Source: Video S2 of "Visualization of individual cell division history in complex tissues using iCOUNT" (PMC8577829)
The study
The authors build a genetic cell division counter by tagging an endogenous, stable protein with a cassette whose fluorescent tag can be exchanged by a recombinase, and use it in mouse and human cells, mouse tissues and brain organoids.

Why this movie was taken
It tests miCOUNT, the version designed for two exchanges, in live mouse embryonic stem cells (E14TG2a). Histone H3.1 carries the cassette. The unrecombined allele encodes H3.1-tdTomato (red), the Cre-recombined allele H3.1-mNeonGreen (green), and the Flp-recombined allele H3.1-Cerulean (blue); histones already made keep their old tag. Cells were co-transfected with Cre and tamoxifen-inducible Flp 6 h before imaging. Tamoxifen was added 24 h into imaging, which then continued for 44 h. Single merged confocal view, stitched from tiles, one image every 40 min, 68 h in total, after an opening title card. Scale bar 20 µm.

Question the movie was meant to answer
What happens to the nuclear colours of individual cells and their descendants over time, before and after tamoxifen?

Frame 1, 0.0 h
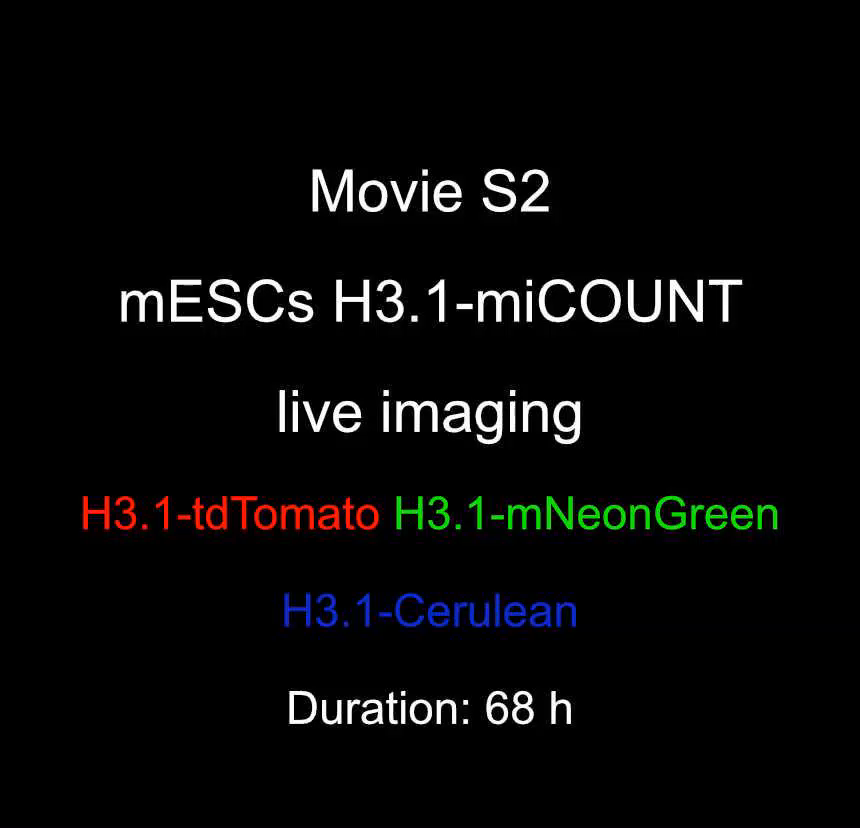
Mouse embryonic stem cells divide quickly, about every 11 to 14 hours in serum culture with a G1 of only about 2 hours (PMC6541595), and each must double its histones in every S phase to package the new DNA. H3.1 is the replication-coupled H3 variant: it is made mainly in S phase, loaded behind the replication forks, and then kept in chromatin. Tagged parental H3.1 in mouse ES cells is known to be recycled and shared almost equally between the two daughters (PMC9076889). These cells carry the tag cassette on endogenous H3.1, so the allele decides the label of new histone while old histone keeps its own. After Cre acts, old H3.1-tdTomato should fall by about half per division as H3.1-mNeonGreen fills in, making the ratio a division record. A cell that recombines but does not replicate should change little, which separates counting from simple elapsed time. Flp, held inactive until tamoxifen at 24 h, should start a second count with H3.1-Cerulean. Transient transfection reaches only some cells, so unrecombined neighbours should serve as controls.

No cells are visible yet: this opening card only names the three tagged histones and the 68 h duration. From the protocol, Cre has had about 6 h since transfection, so most nuclei probably still hold mainly H3.1-tdTomato; the next frames must test that.

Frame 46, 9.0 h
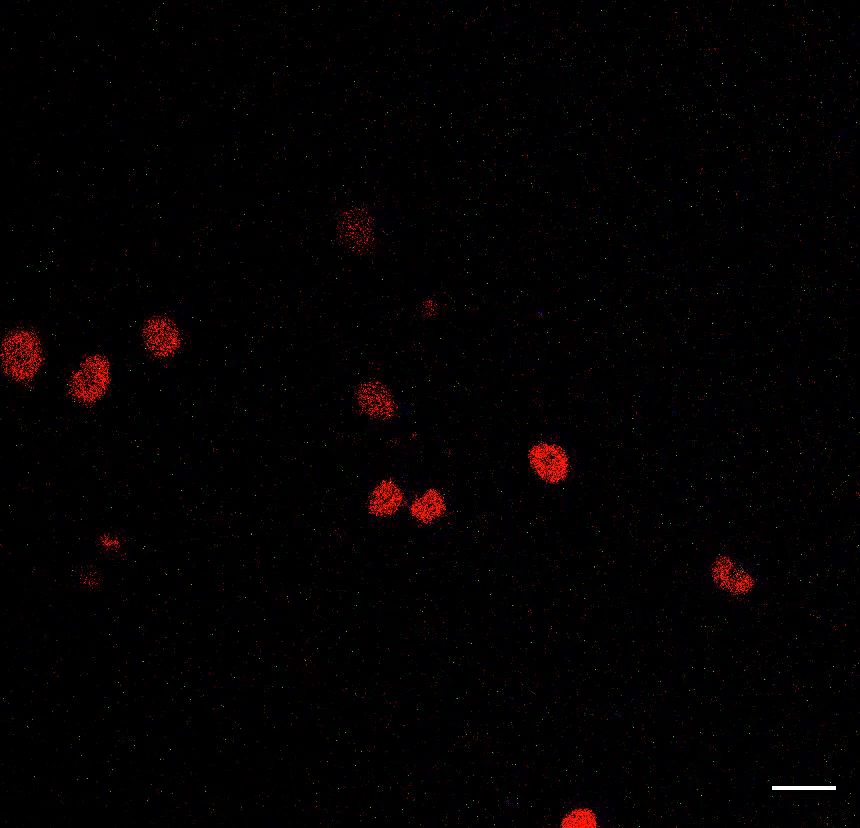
The stem cells still carry chromatin built almost entirely from histone made before recombination: about ten nuclei hold H3.1-tdTomato, with no mNeonGreen or Cerulean clearly above background. This starting state supports the earlier prediction, but it does not show that Cre has yet to act. A cell may already have switched its allele, because mNeonGreen appears only after new H3.1 is transcribed, translated, matured into a fluorescent form and loaded, mostly in S phase. Missing Cerulean is expected before tamoxifen.

The nuclei differ in H3.1-tdTomato brightness, probably because they sit at different heights in the single confocal plane and at different cell-cycle stages. So dimness alone cannot yet be read as dilution by division. Two small, similarly bright neighbouring nuclei may be recent sisters, though no division was seen. The title card fills all the earlier labelled hours, so this is the very first image, about 6 h after transfection, and intervals are better counted at 40 min per new image than read from the labels.

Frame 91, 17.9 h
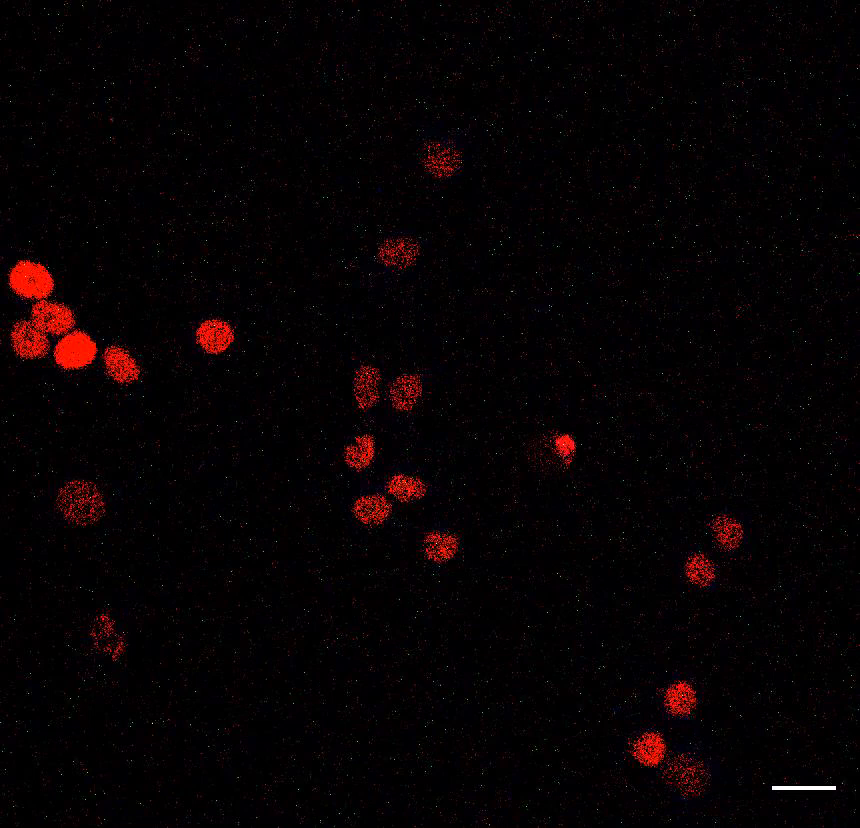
The stem cells have gone through a round of division on unrecombined histone: nuclei have roughly doubled to about twenty, yet all still show only H3.1-tdTomato. The two small neighbours suspected to be sisters enlarged over several hours, and each then split, as did the nucleus beside them. That supports recent birth, and puts their cycle at about 10 h at 40 min per image, a little shorter than the 11 to 14 h reported for serum cultures.

The large nuclei kept their signal as they grew, which suggests that S phase replaced histone from an unrecombined allele, so daughters need not dim. Division alone therefore leaves no colour record without an allele switch. Cre may have acted too recently to show, or missed these cells.

One cell instead collapsed into a compact bright clump that never resolved into daughters, probably dying. Another became lobed and intensely bright hours before giving two bright nuclei, possibly after a failed or delayed mitosis.

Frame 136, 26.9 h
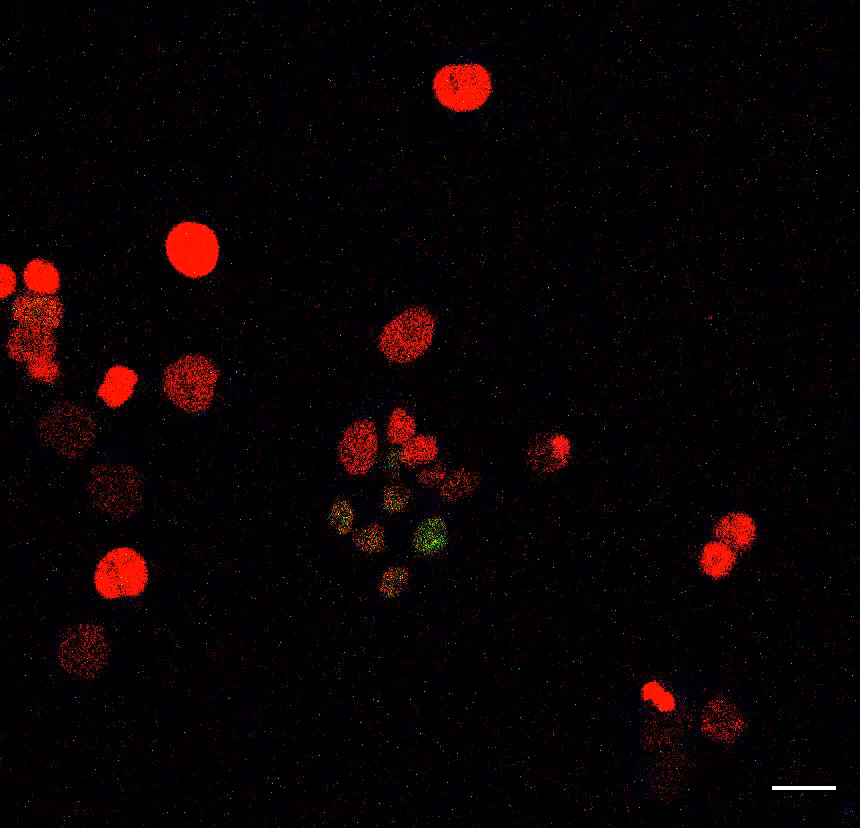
Some stem cells in the central colony have now switched alleles and are building chromatin with new histone. H3.1-mNeonGreen rises first in one growing nucleus from about 20.5 h, then in two neighbours over the next few hours. It appears before these cells divide and alongside remaining H3.1-tdTomato, as expected if S-phase loading mixes new histone into old. All three descend from the two small neighbours taken for sisters at the start, while both daughters of the cell beside them stay tdTomato-only and serve as controls. Cre therefore probably reached one small lineage, and the staggered onset reflects different times of recombination or S-phase entry.

By 26.9 h the three mixed nuclei have divided, the strongest passing through a mixed plate at 26.3 h, and their small daughters carry both tags. Mitosis thus shares out the mixture, while synthesis changes its ratio. Births at 17.9 h put this cycle at about 10 h by image count.

Several unrecombined nuclei became very bright; new tdTomato synthesis may contribute, but the fastest jumps probably reflect movement into focus. One nucleus in the left-hand colony also shows weak mNeonGreen over strong tdTomato, perhaps a second, partial switch. Cerulean is not evident, as expected, since only about 20 h of imaging have passed and tamoxifen is not yet due.

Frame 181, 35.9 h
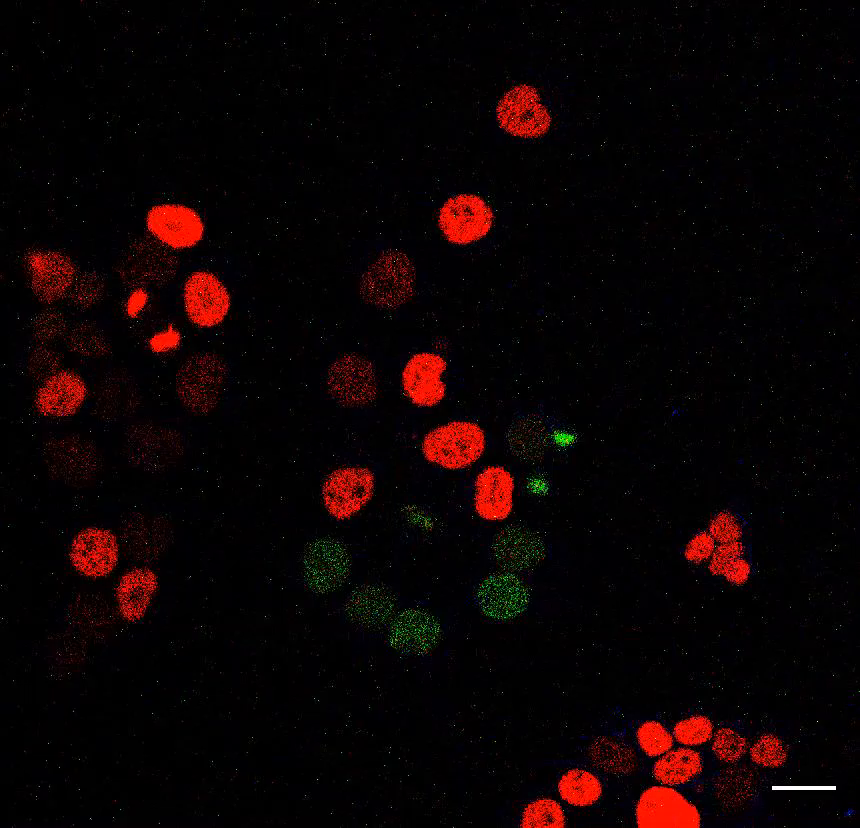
The recombined stem cells have moved from mixed chromatin to chromatin made mostly of new histone. As their small newborn nuclei expand, the mNeonGreen-to-tdTomato ratio rises about threefold between 27.5 and 32 h, then levels off until mitosis, as expected of S phase followed by G2. Nuclear growth spreads out the old histone, but the change in ratio requires that newly loaded H3.1 come mainly from the switched allele. The fourth member of the founding group divided while still tdTomato-only, and both its daughters gain mNeonGreen from about 30 h, bringing the clone to eight. By 35.9 h the brightest of them has split into two compact chromatin masses, and a dimmer relative looks condensed, probably for mitosis. Compaction likely explains the masses' sudden brightness.

Unrecombined neighbours also divide, but their daughters refill with tdTomato. One newborn from about 27.5 h is separating its chromosomes again at 35.9 h, a cycle of about 9 h by image count. The left-hand nucleus with weak mNeonGreen also divides, leaving a faint trace in its daughters that does not build up.

Background and nuclei in all channels dim together between 28.7 and 29.3 h, so part of the tdTomato drop there is an imaging change, probably the pause to add tamoxifen. Cerulean is still not evident: Flp may have missed these cells, or switched cells may not yet have loaded enough new histone.

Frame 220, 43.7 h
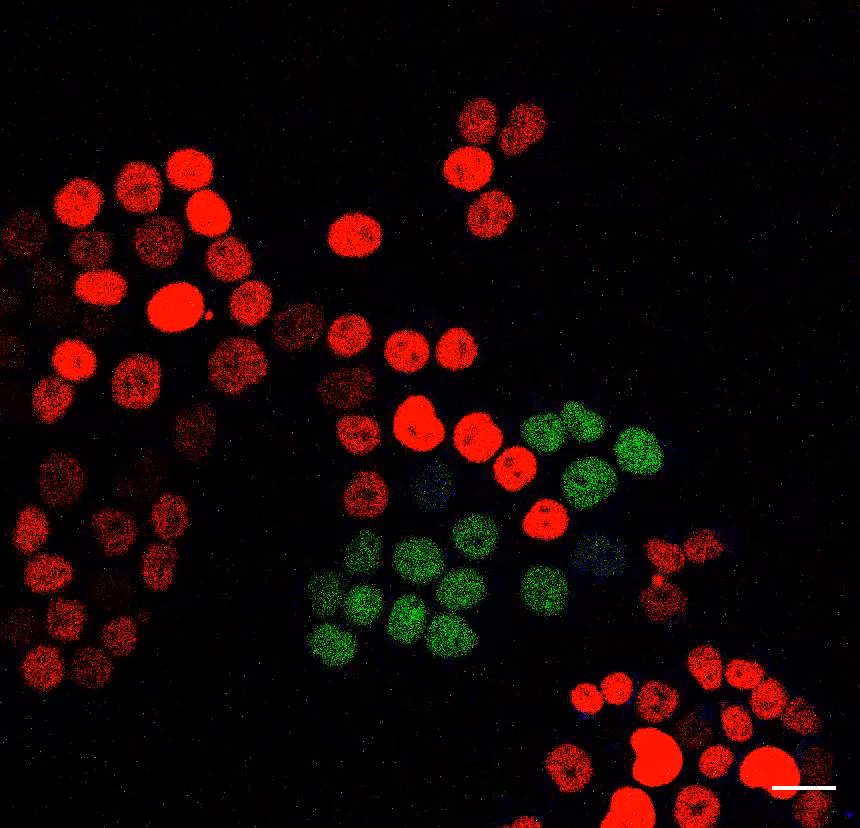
Flp has now opened the second count: two cells in the mNeonGreen clone are loading H3.1-Cerulean. The eight recombined cells divide almost together, between about 36 and 37.7 h, giving sixteen small, dim nuclei. That synchrony fits a shared, recent origin. Most daughters then brighten in mNeonGreen while tdTomato fades below detection, as expected if each new S phase adds switched histone to diluted old histone.

Two daughters instead stay dim, and Cerulean becomes visible in them at about 41 h, some 4 to 5 h after birth. They still carry mNeonGreen made before the second exchange: in one, the total mNeonGreen signal stays level to 43.7 h while Cerulean doubles, so new histone is being added without visible loss of old. Cerulean appears within an interphase, hours after birth, so division is not the immediate trigger of the visible switch; new synthesis, probably in S phase, is. Their apparent sisters remain mNeonGreen, which suggests Flp acted in individual cells late or after mitosis, though crowding leaves this pairing uncertain.

Unrecombined neighbours also pass through mitosis, yet their daughters regain tdTomato as they grow, still serving as controls.

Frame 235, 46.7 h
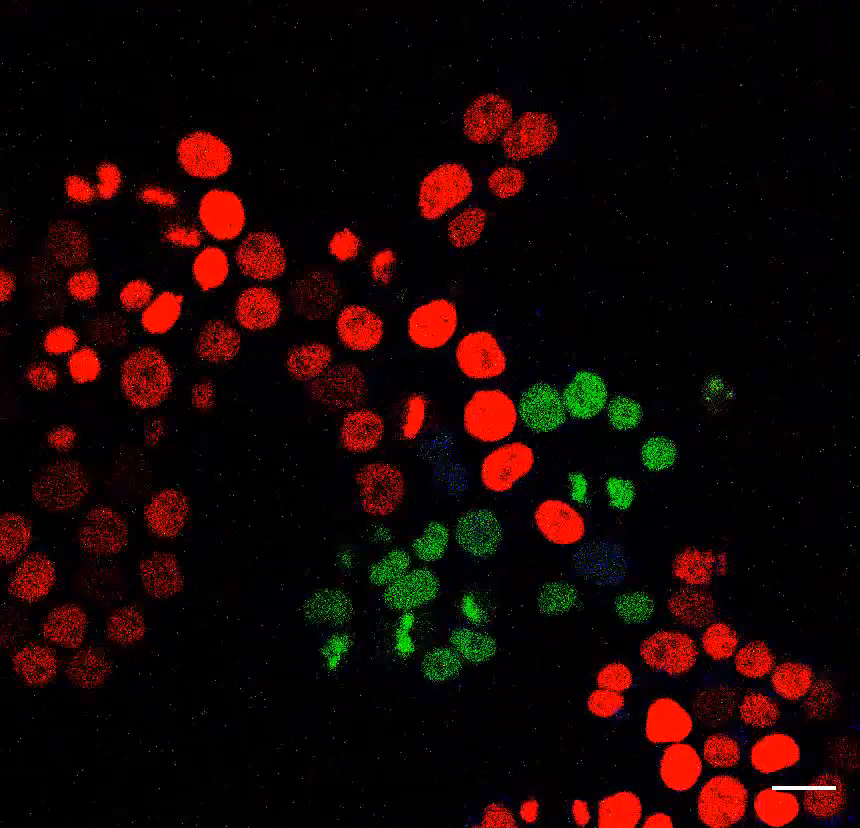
The mNeonGreen clone is entering its next wave of mitosis. From about 45 h its chromatin starts condensing into compact bright plates, and by 46.7 h several cells have split while others are still dividing. Most were born at 36 to 37.7 h, so the earliest cycles last about 9 to 10 h by image count. Partial synchrony has therefore lasted another generation, which fits a shared origin.

One of the two H3.1-Cerulean cells also divides, at about 46.3 h and some 11 h after birth, leaving two faint neighbouring daughters that both carry Cerulean. Recombination is heritable in the allele, but these newborns probably glow with histone their mother loaded: her Cerulean had roughly tripled since 40 h while her total mNeonGreen stayed level. Both are dim, as expected after a single round of synthesis is shared between two cells. The other Cerulean cell has not divided, yet its signal now shows less mNeonGreen against Cerulean, so the ratio shifts during interphase. Growth would dilute both labels alike, so continued loading of new histone is the likelier cause.

Unrecombined neighbours divide too, some going from a rounded nucleus to separated daughters within about an hour, and keep only tdTomato.

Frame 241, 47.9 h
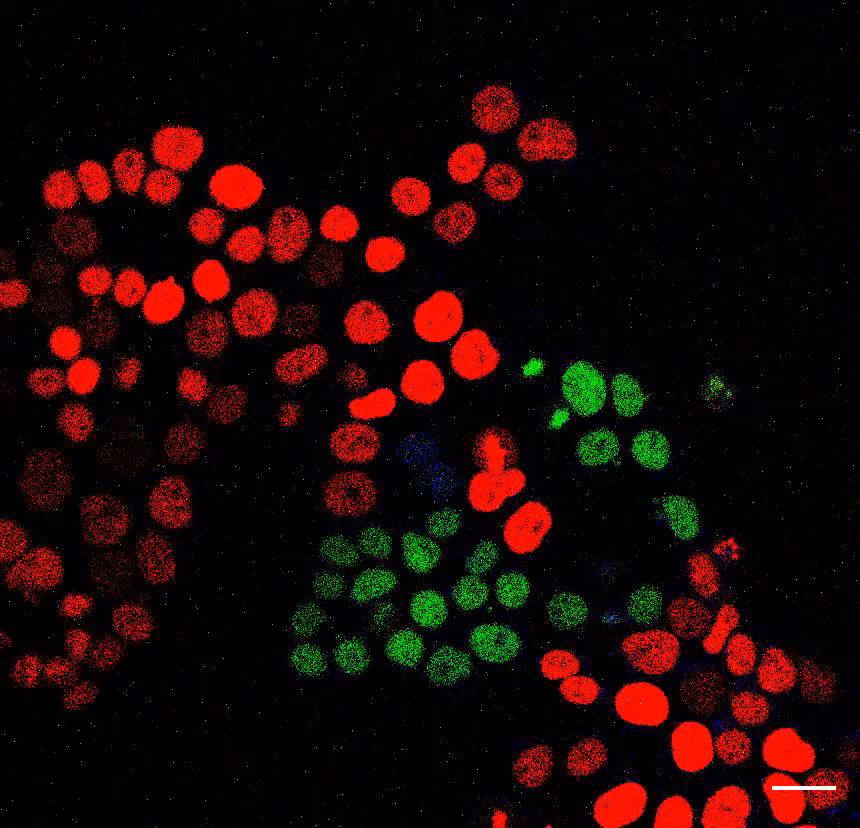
The clone is completing this mitotic wave, and the second Cerulean-positive cell now divides as well. Its large nucleus condenses into a compact plate by 47.3 h and has apparently split by 47.9 h into two small masses, the fainter probably partly out of focus. Born at about 37 h, it took roughly 12 h by image count, slower than most of the clone, so loading H3.1-Cerulean does not visibly block division, though a modest delay cannot be excluded. The other Cerulean daughters remain paired and dim, as expected before a new S phase.

The mNeonGreen cells rise from about 20 nuclei to about 25. Their bright plates become rounder, dimmer daughters as chromatin decondenses, with no clear change of label: mitosis shares old histone without recoding it. One round nucleus becomes two well-separated compact masses between consecutive images, so chromosome segregation can fall within 40 min.

Among unrecombined neighbours, one metaphase-like plate yields two tdTomato daughters. Another cell stays condensed from 47.3 to 47.9 h; its diffuse halo may be soluble histone released when the nuclear envelope broke down.

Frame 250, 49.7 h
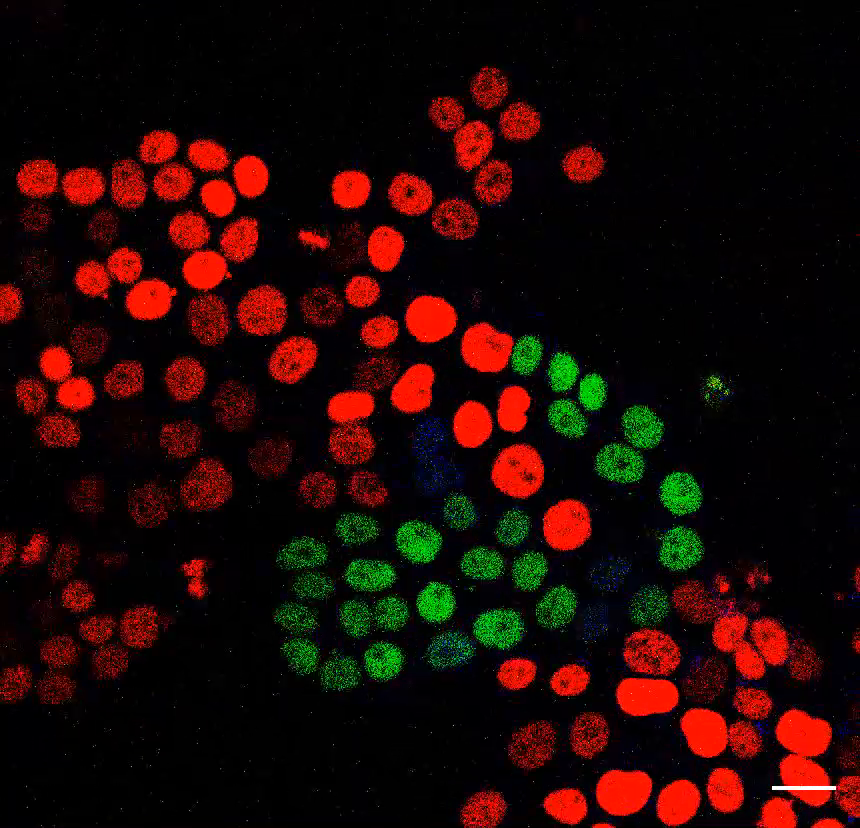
The clone has nearly finished its mitotic wave, and a third cell now enters the second count. One nucleus at the clone's lower edge, born about 45.5 h, gains H3.1-Cerulean steadily from about 47.5 to 48 h and is clearly mixed by 49.7 h. It gains this label in interphase, about 2 to 3 h after birth, supporting new synthesis as the trigger; the delay behind the first two cells suggests later Flp recombination or S-phase entry.

The second Cerulean mother's two daughters expand into equally dim nuclei, confirming her division and near-equal histone sharing. The first Cerulean pair, born about 1.5 h earlier, is already brightening while its mNeonGreen stays level, so these cells have probably begun a new S phase; the later pair has not. A late mNeonGreen cell forms a plate and splits, both daughters keeping its label.

Unrecombined mitoses are numerous: one nucleus goes from interphase through a ragged plate and separated chromosomes to round daughters within about 2 h, and two neighbours at the colony tip divide together. The condensed cell with the halo also yields two tdTomato daughters, so its delay was temporary.

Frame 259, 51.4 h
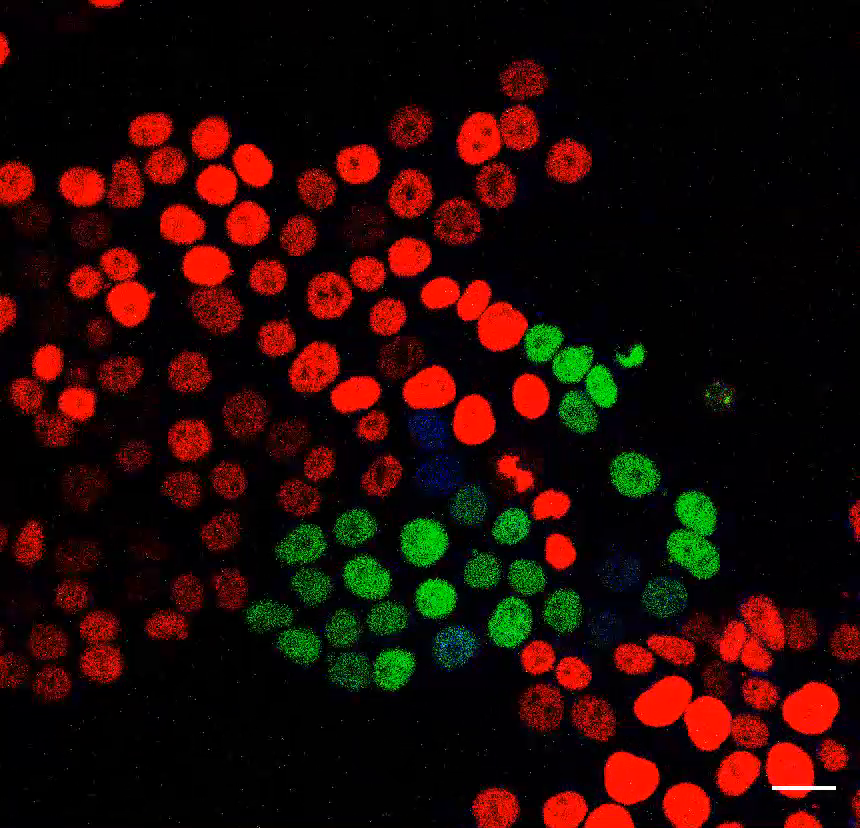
The mNeonGreen clone is mostly back in interphase and refilling its chromatin: many nuclei born in the last wave enlarge and brighten, as expected if new H3.1 is now being loaded. One Cerulean pair, born at about 46.3 h, keeps brightening while the later-born pair stays dim. That lag fits loading in S phase rather than at division, though focus may contribute.

The third Cerulean-positive cell shifts further from mNeonGreen without dividing. A probable fourth appears near the dim pair and a fifth just below the first pair, each gaining Cerulean in an mNeonGreen nucleus, so second-count onset remains staggered.

At the clone's outer edge, one mNeonGreen nucleus is lost from its place by 50.9 h as a compact, crescent-like mass appears nearby. They may be one cell, rounding for mitosis or dying; no daughters are seen.

Unrecombined cells keep dividing. One large nucleus forms a plate by 50.3 h and two daughters by 50.9 h. The brightest mothers leave bright daughters, showing that tdTomato stays concentrated when nuclear volume is partitioned along with the histone.

